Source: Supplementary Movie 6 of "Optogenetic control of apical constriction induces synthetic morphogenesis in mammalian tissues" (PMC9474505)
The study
The authors built OptoShroom3, a two-part, blue-light-controlled version of Shroom3, a regulator of apical constriction. Light is meant to make the two parts (GFP-NShroom3-iLID and SspB-mCherry-CShroom3) bind. They test it in epithelial sheets and organoids.

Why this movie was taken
It tests whole-colony stimulation on a soft, deformable substrate. MDCK (dog kidney epithelial) cells stably expressing OptoShroom3 were grown as flat, single-layered colonies on a thick Matrigel bed pre-treated with acetic acid, and used 2 days after seeding. Stimulated colonies got 488 nm light for 57 min of every hour. Green is GFP-NShroom3-iLID, the part that sits at apical cell junctions; it also shows the colony outline. Confocal stacks; part of the movie is a 3D rendering in a wireframe box with a z axis. A clock in hours is printed, reading 24 h at the end. Scale bar 100 µm. The number of colonies or views, and whether an unstimulated control is included, are not known.

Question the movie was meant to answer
Does the shape of the colony change over hours of light stimulation, and if so, how and where?

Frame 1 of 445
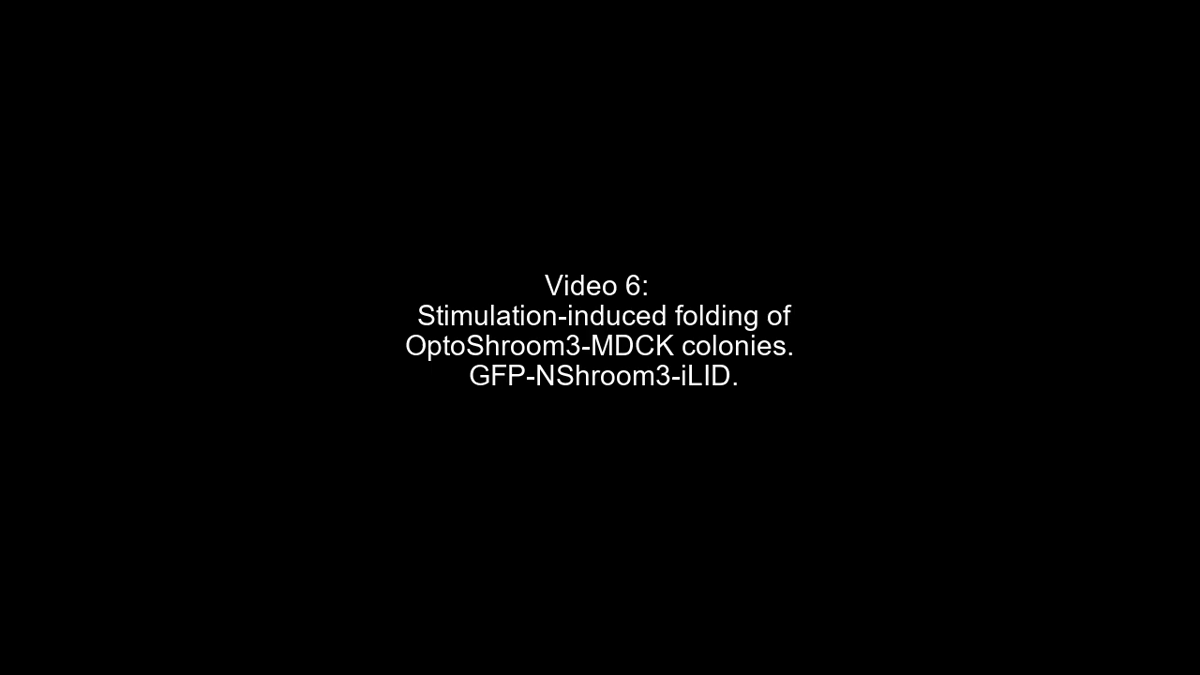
The MDCK colony is a single sheet of polarised kidney epithelial cells, tied together at their apical junctions by belts of actin and myosin and resting basally on soft Matrigel. In epithelia generally, Shroom3 binds apical actin through its N-terminal part and recruits Rho kinase (ROCK) through its C-terminal part. ROCK activates myosin II, the belt tightens, and the apical face shrinks. OptoShroom3 splits these two jobs: GFP-NShroom3-iLID sits at the junctions, and blue light should make it capture SspB-mCherry-CShroom3, bringing ROCK with it. iLID relaxes in the dark within minutes, so 57 min of light per hour should keep the pathway nearly continuously on.

The experiment asks whether that apical tension can reshape a whole colony. If apices shorten more than bases, cells should become wedge-shaped and the sheet should curl with its apical side inward, probably starting at the free edge, provided the Matrigel yields. Contraction equal at both faces would instead shrink the colony without bending it.

No cells are visible yet: this title card names folding as the outcome, but the colony's starting shape, and any response, remain to be seen. The GFP will report the junctions and colony outline, not myosin activity directly.

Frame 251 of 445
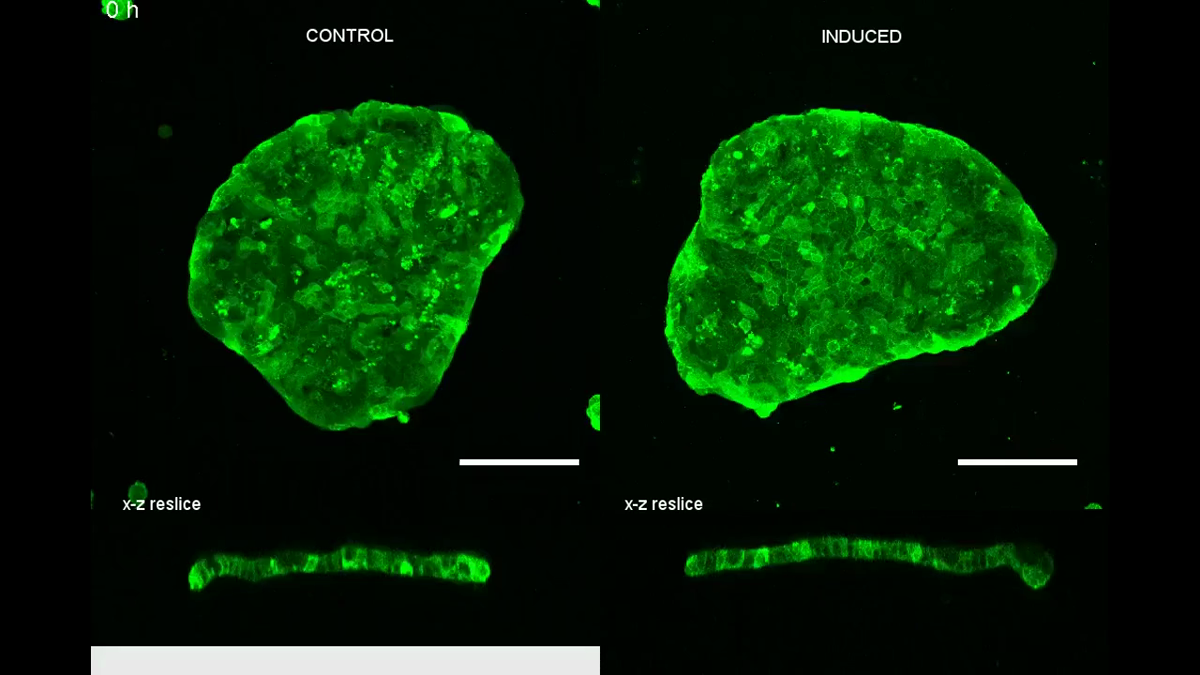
Before stimulation, both colonies are intact, nearly flat monolayers, so apical and basal tension are roughly balanced. In cross-section each is a single layer of columnar cells spanning roughly 300 µm, broadly level in the middle. The rims already dip: both ends of the control and one end of the induced colony turn down, apparently toward the Matrigel. If the apical face is up, this is opposite to the curl that apical constriction should produce, perhaps because border cells wrap around or pull into the soft gel. An upward-lifting rim would therefore have to reverse this bend.

GFP-NShroom3-iLID outlines a mesh of cell junctions, but also fills cells to very different degrees, so OptoShroom3 expression is uneven and cells may pull unequally. The bright rim probably reflects tilted cells overlapping in projection rather than stronger recruitment. The control helps separate light-driven folding from growth or spontaneous curling, though imaging GFP at 488 nm must briefly activate it too. No response is visible at 0 h.

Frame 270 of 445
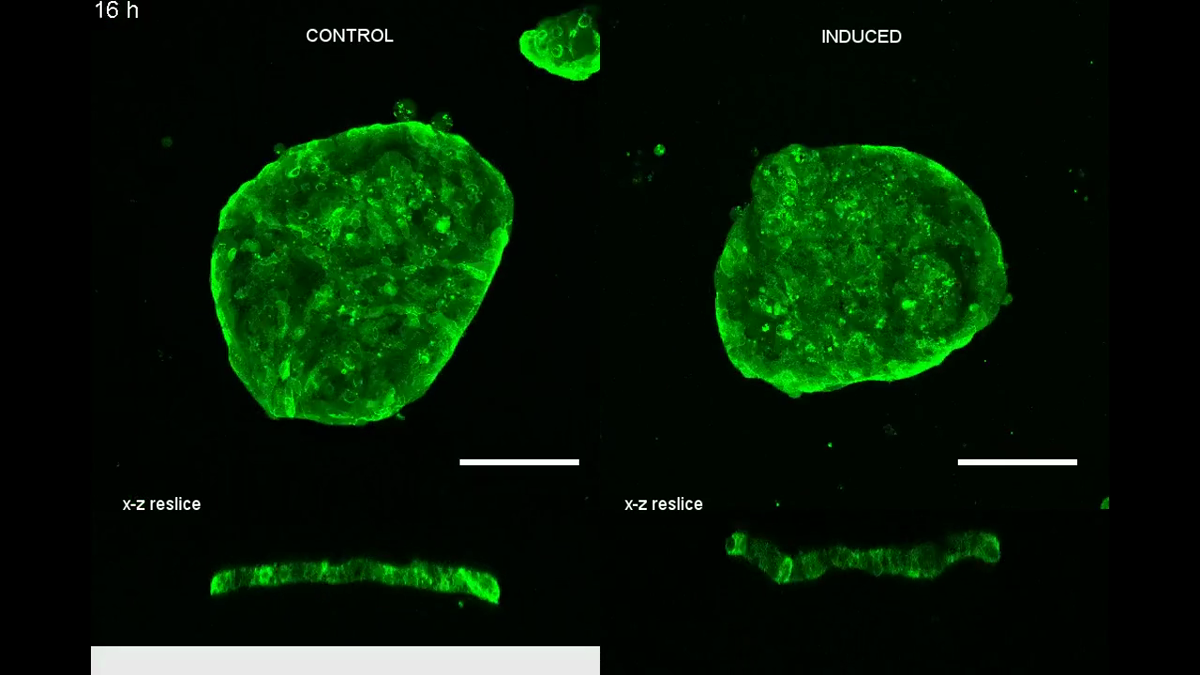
The light-stimulated colony has contracted and reversed its bend: its rims now curl upward, as expected if apical tension exceeds basal tension. Its cross-section shortens by about a quarter and the cell layer thickens, so cells are probably becoming taller and narrower as the sheet packs inward. The end that dipped at 0 h has risen by about 8 h. By 16 h both ends stand above a wavy middle, and one stretch of margin bulges up beside a notch. Free edges probably lift first because no neighbouring cells hold them down.

The control shrinks slightly in outline, but its section keeps nearly the same length and its ends still turn down, so spontaneous compaction does not explain the reversal. iLID binding takes seconds in other work, so these hours probably reflect sustained ROCK–myosin pulling while cells rearrange and the gel yields or basal adhesions release. The wavy middle could be uneven OptoShroom3 expression or buckling under compression; GFP cannot distinguish them.

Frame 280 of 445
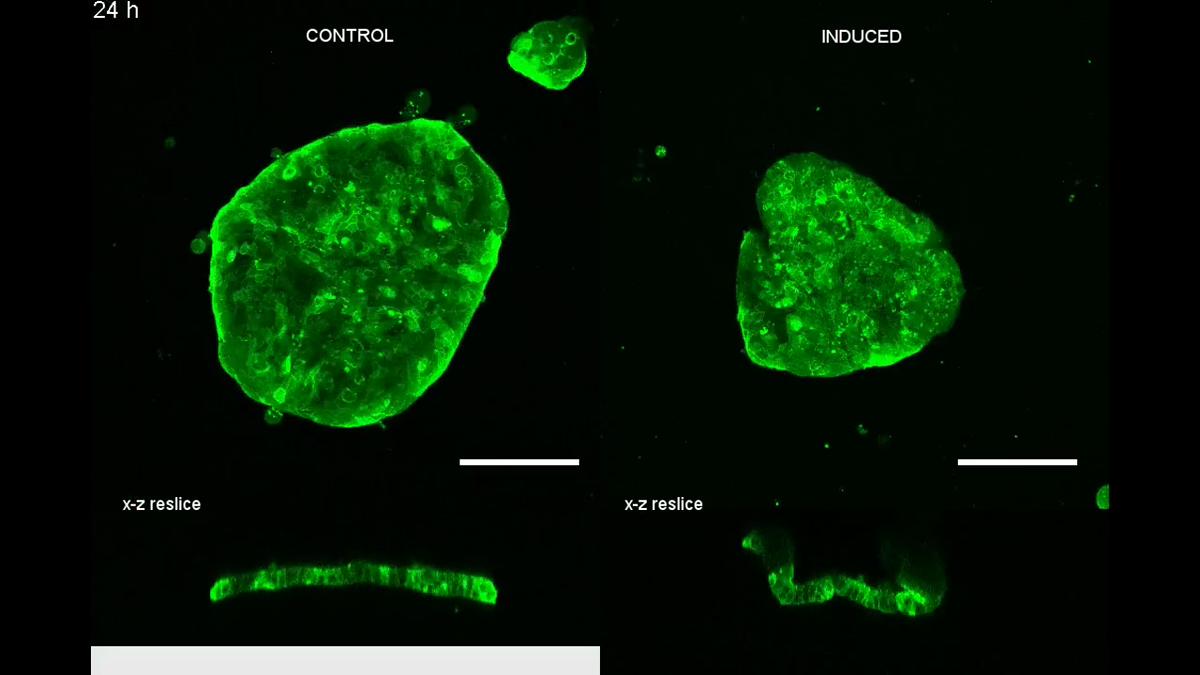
The stimulated colony goes from curled to cup-shaped, and the folding is now concentrated in a peripheral hinge. Little changes from 16 to 18 h; then the second end climbs, and by 24 h both ends of the section rise steeply from a narrower, still humped floor. This delayed, faster phase suggests a threshold: once the border cells' basal adhesions let go or the Matrigel yields, the same apical pull meets less resistance.

The colony's outline narrows by roughly another fifth, but much of that is the sheet turning upright, so width alone overstates how far cells have contracted. The notch deepens between two raised flaps, probably because a flat disc becoming a cup has surplus margin that must pleat or contract. Tension along the margin, like a purse string, could also help. One wall is dim and nears the top of the imaged volume, so its full height is uncertain.

The control stays broad, with its ends down, supporting a light-dependent response.

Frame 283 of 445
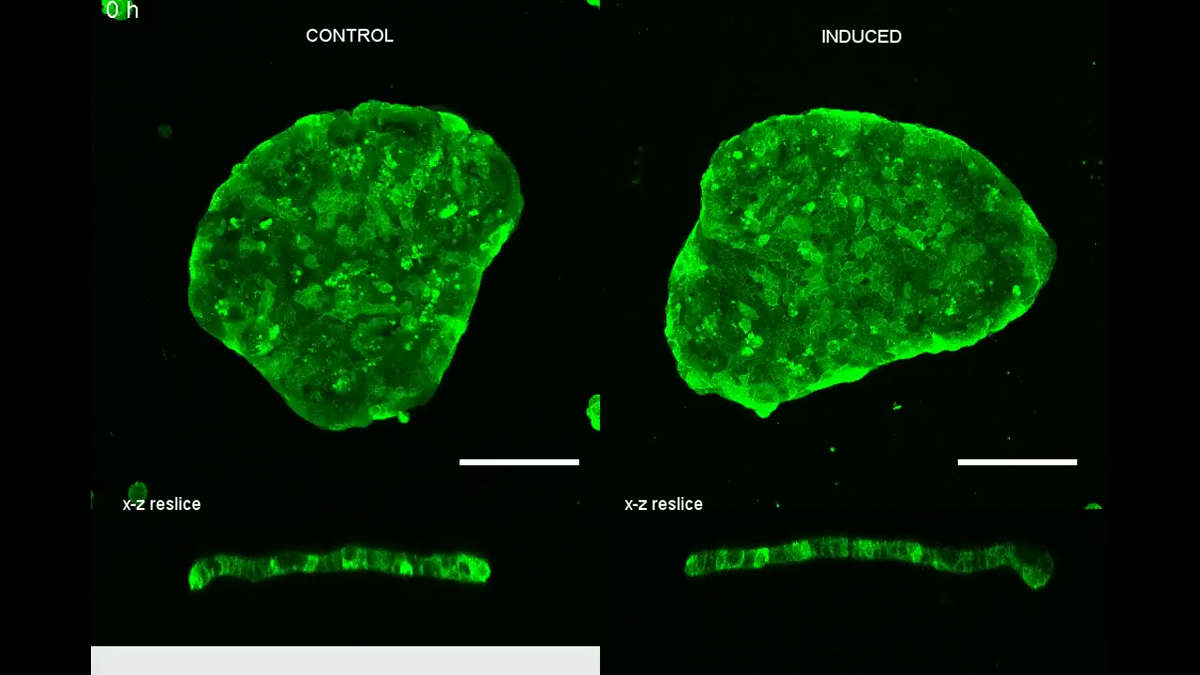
The colony has not relaxed: the clock returns to 0 h and the same two colonies reappear, so this is a replay of the start, not recovery in the dark.

Seen next to its 24 h cup, the induced colony's flat starting sheet shows how much it reorganises. Its outline falls from roughly 330 × 260 µm to 190 × 190 µm, losing more than half its projected area (about 55%) through contraction and tilting of the walls together. The control loses only about 8–10%, and its shallow indentations smooth out, as expected from ordinary tension along a colony margin.

The induced colony ends with a deep notch on the side where its margin was slightly indented at the start. A shared side does not show that one became the other: a shallow indentation should also flatten under margin tension, and a lifting rim can pleat a new notch. With light delivered to the whole colony, the pattern of folding probably comes from colony geometry, adhesion and uneven OptoShroom3 expression.

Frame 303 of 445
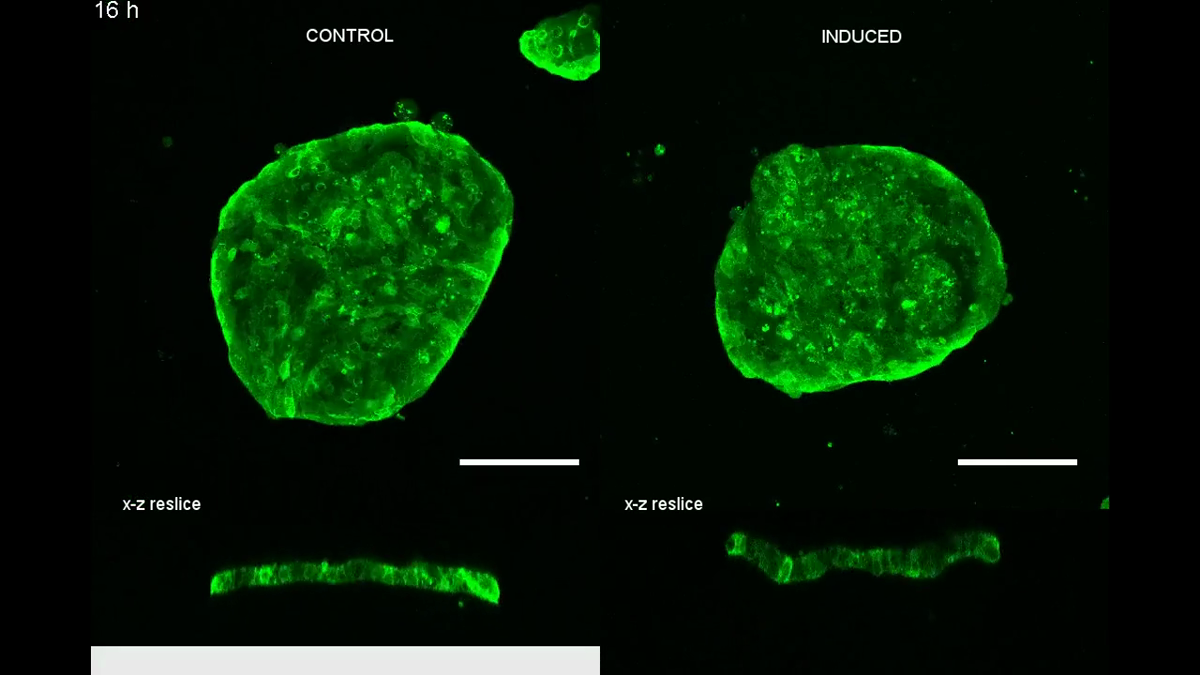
The finer-timed replay separates ordinary settling, light-dependent contraction and bending. In the first 2 h the stimulated colony loses about 7% of its projected area, but the control loses about as much, so this first step cannot be credited to sustained light. After that the colonies part: the control's area hardly changes, while the stimulated colony keeps contracting and is about 31% smaller by 16 h. Its section shortens from about 310 to 230 µm, against about 4% in the control, whose ends stay down.

Bending comes later and in steps. The initially drooping end is raised by 8–10 h, but the opposite end stays nearly level until 10 h and then lifts by 14 h. Apical tension probably acts throughout, while local adhesion, gel resistance or shape sets when each margin gives way.

The first hinge forms beside a dip present at 0 h; a crescent-shaped groove deepens there as the interior domes up, consistent with a compressed sheet buckling inside a lifting rim.

The margin's starting indentation smooths out by 6–8 h, as in the control, and a notch then appears beside a newly bulging flap by 14 h. Lifting margin probably makes this pleat anew.

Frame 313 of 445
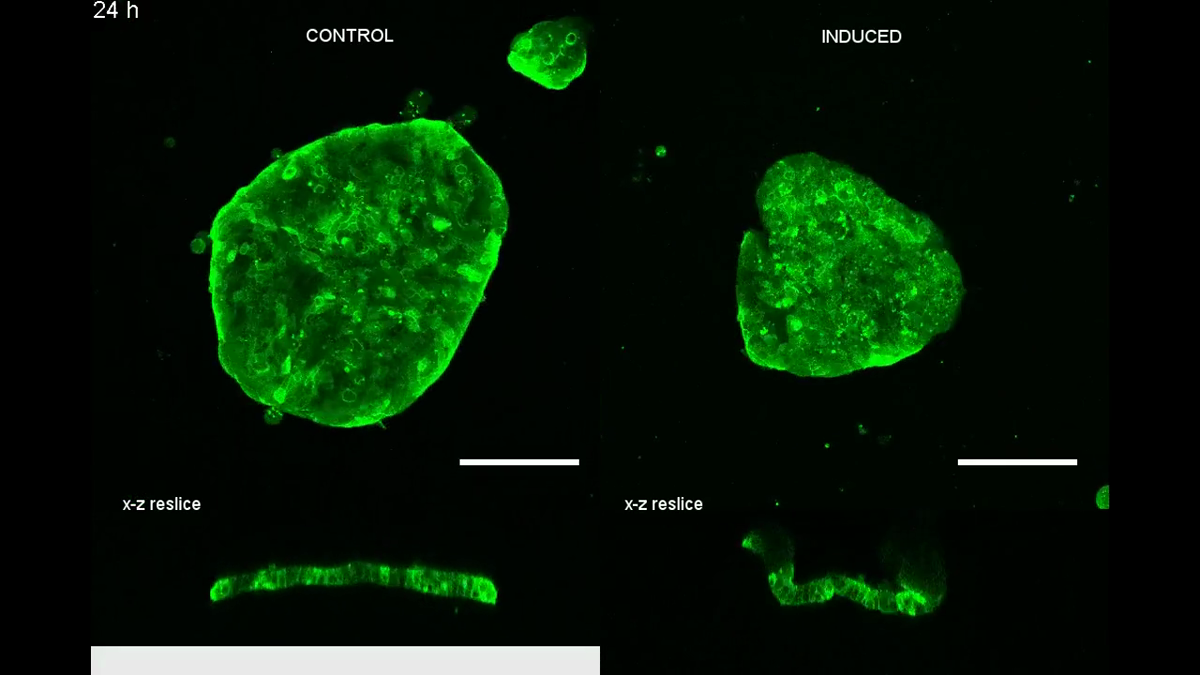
The stimulated colony now finishes its cup mainly by rotating its margin upward at the hinges rather than by shrinking its floor. The section narrows from about 230 to 170 µm between 16 and 24 h, yet the sheet traced along its bends hardly shortens and the floor between them stays roughly 120 µm long. In-plane contraction therefore belongs mostly to the first 16 h.

The walls move unequally. One is sloping at 20 h and near vertical by 22 h, while the opposite wall steepens less and still flares outward at its tip. The notch, already about 10 µm deep at 16 h, stays so until about 20–22 h and then deepens to about 15 µm by 24 h as the walls steepen, which supports pleating of surplus edge. The missing rim at 24 h is probably a wall rising out of the imaged volume, not lost cells.

The floor also sits about 25 µm lower, perhaps pressed into yielding Matrigel as the margin is pulled up. The control's section shifts only 2–3 µm over the same hours, so shared focus drift is an unlikely explanation, though drift at this colony alone remains possible. The control stays broad and end-down.

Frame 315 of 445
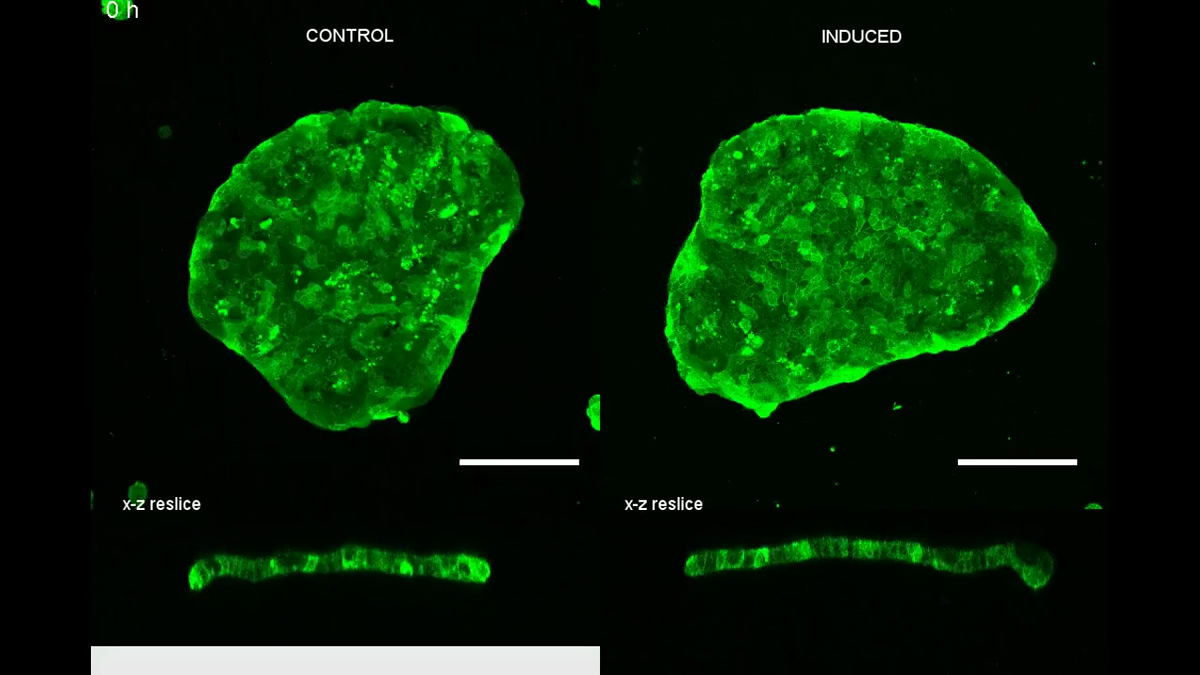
The colony has not unfolded: the clock is back at 0 h, so this is another replay of the start and says nothing about relaxation in the dark.

Seeing the 24 h cup directly against its flat origin helps separate shrinkage from folding. The stimulated section's span falls from about 310 to 170 µm, but traced along the walls and floor, the sheet is still roughly 240 µm long. Only part of the narrowing is therefore lost tissue length; the rest is margin turned upright. These are estimates, since one wall fades near the top of the imaged volume and the section may cut different cells as the colony deforms.

The floor also looks somewhat thicker than the starting sheet, consistent with cells becoming taller as they narrow. The crisp junctional mesh of GFP-NShroom3-iLID at 0 h is harder to resolve by 24 h, probably because cells are crowded and tilted; that alone does not show junction loss.

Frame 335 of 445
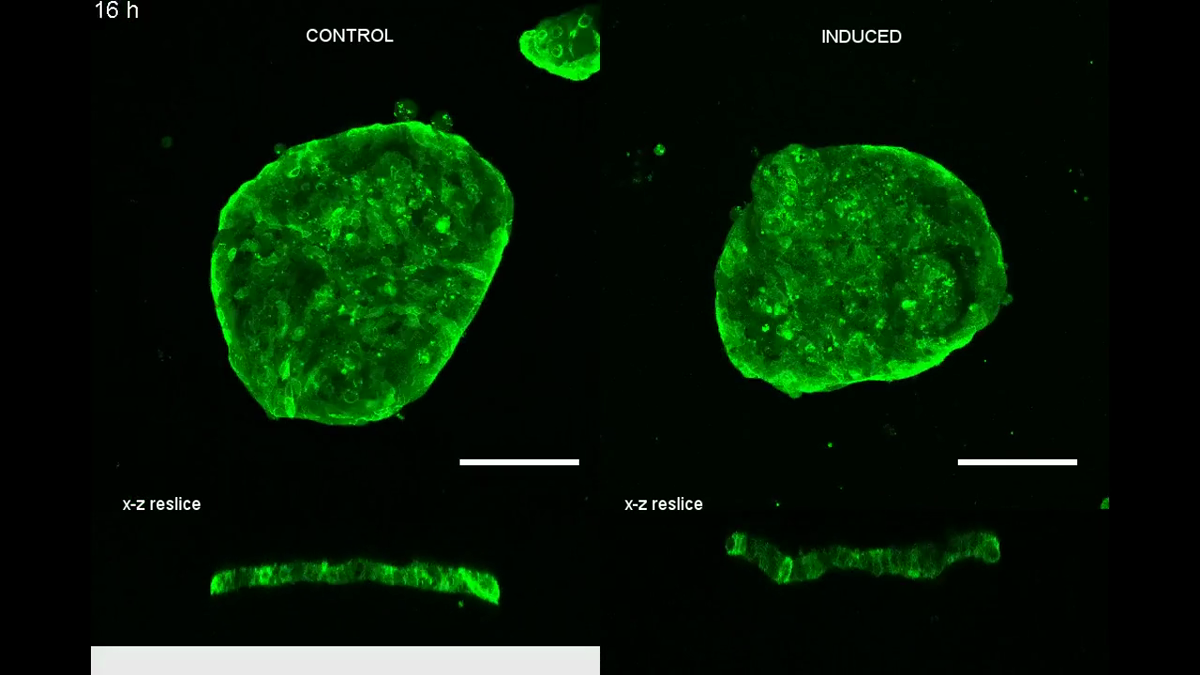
The stimulated colony first contracts in its plane and then bends. This replay shows the same experiment again, so it confirms the order of events but is not a second trial.

By 16 h the induced outline has lost roughly 30% of its projected area, against about 10% in the control. The control loses nearly all of this in the first 2 h, when the induced colony shrinks by a similar amount, so that part is ordinary compaction or brief activation during imaging. Only the later excess can be credited to sustained light. The loss is also uneven: the long axis shortens by about a quarter and the short one by about an eighth, and the pointed tip rounds off, as expected if the margin is under tension and pulls hardest where it is most curved.

The groove inside that tip is clear by 8 h, while the flap and notch on the opposite side become prominent only between 12 and 16 h, so the margin yields locally.

Rounded cells sit along both margins by 16 h, probably shed or extruded, so cell loss is not specific to stimulation and looks too slight to explain the contraction.

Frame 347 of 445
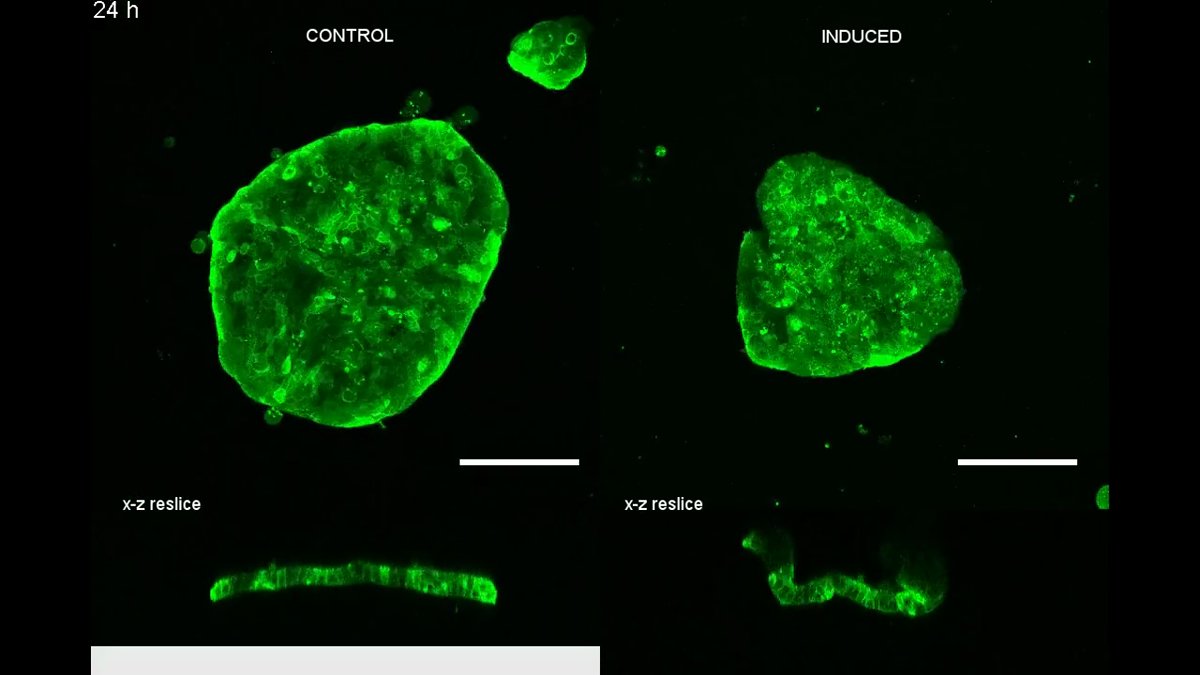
The late folding spreads along the stimulated colony's edge as a hinge, instead of lifting the whole margin at once. At 16–18 h the groove is mainly a short crescent inside the rounded tip. By 20–22 h it extends along the adjoining margin, and the rim outside it narrows and dims as it turns upright. Cells coupled through their junctions probably pass the bend along, so each lifted stretch loads its neighbours. The rim need not peel off its substrate to do this: when the same authors stimulated another colony on bead-labelled Matrigel (Supplementary Movie 7), the gel rose against the outside of the folding rim with no visible gap. Here the gel is unlabelled, so dragging and peeling cannot be told apart. The opposite wall was already raised, while another stretch of margin stays bright through 24 h, so lifting remains uneven.

By 24 h that rim has left the projection and the domed interior forms the outline there. Because the wall has risen beyond the imaged volume, my earlier loss of more than half the projected area partly counts tissue that is only unseen.

The control's section barely shortens and still bends down.

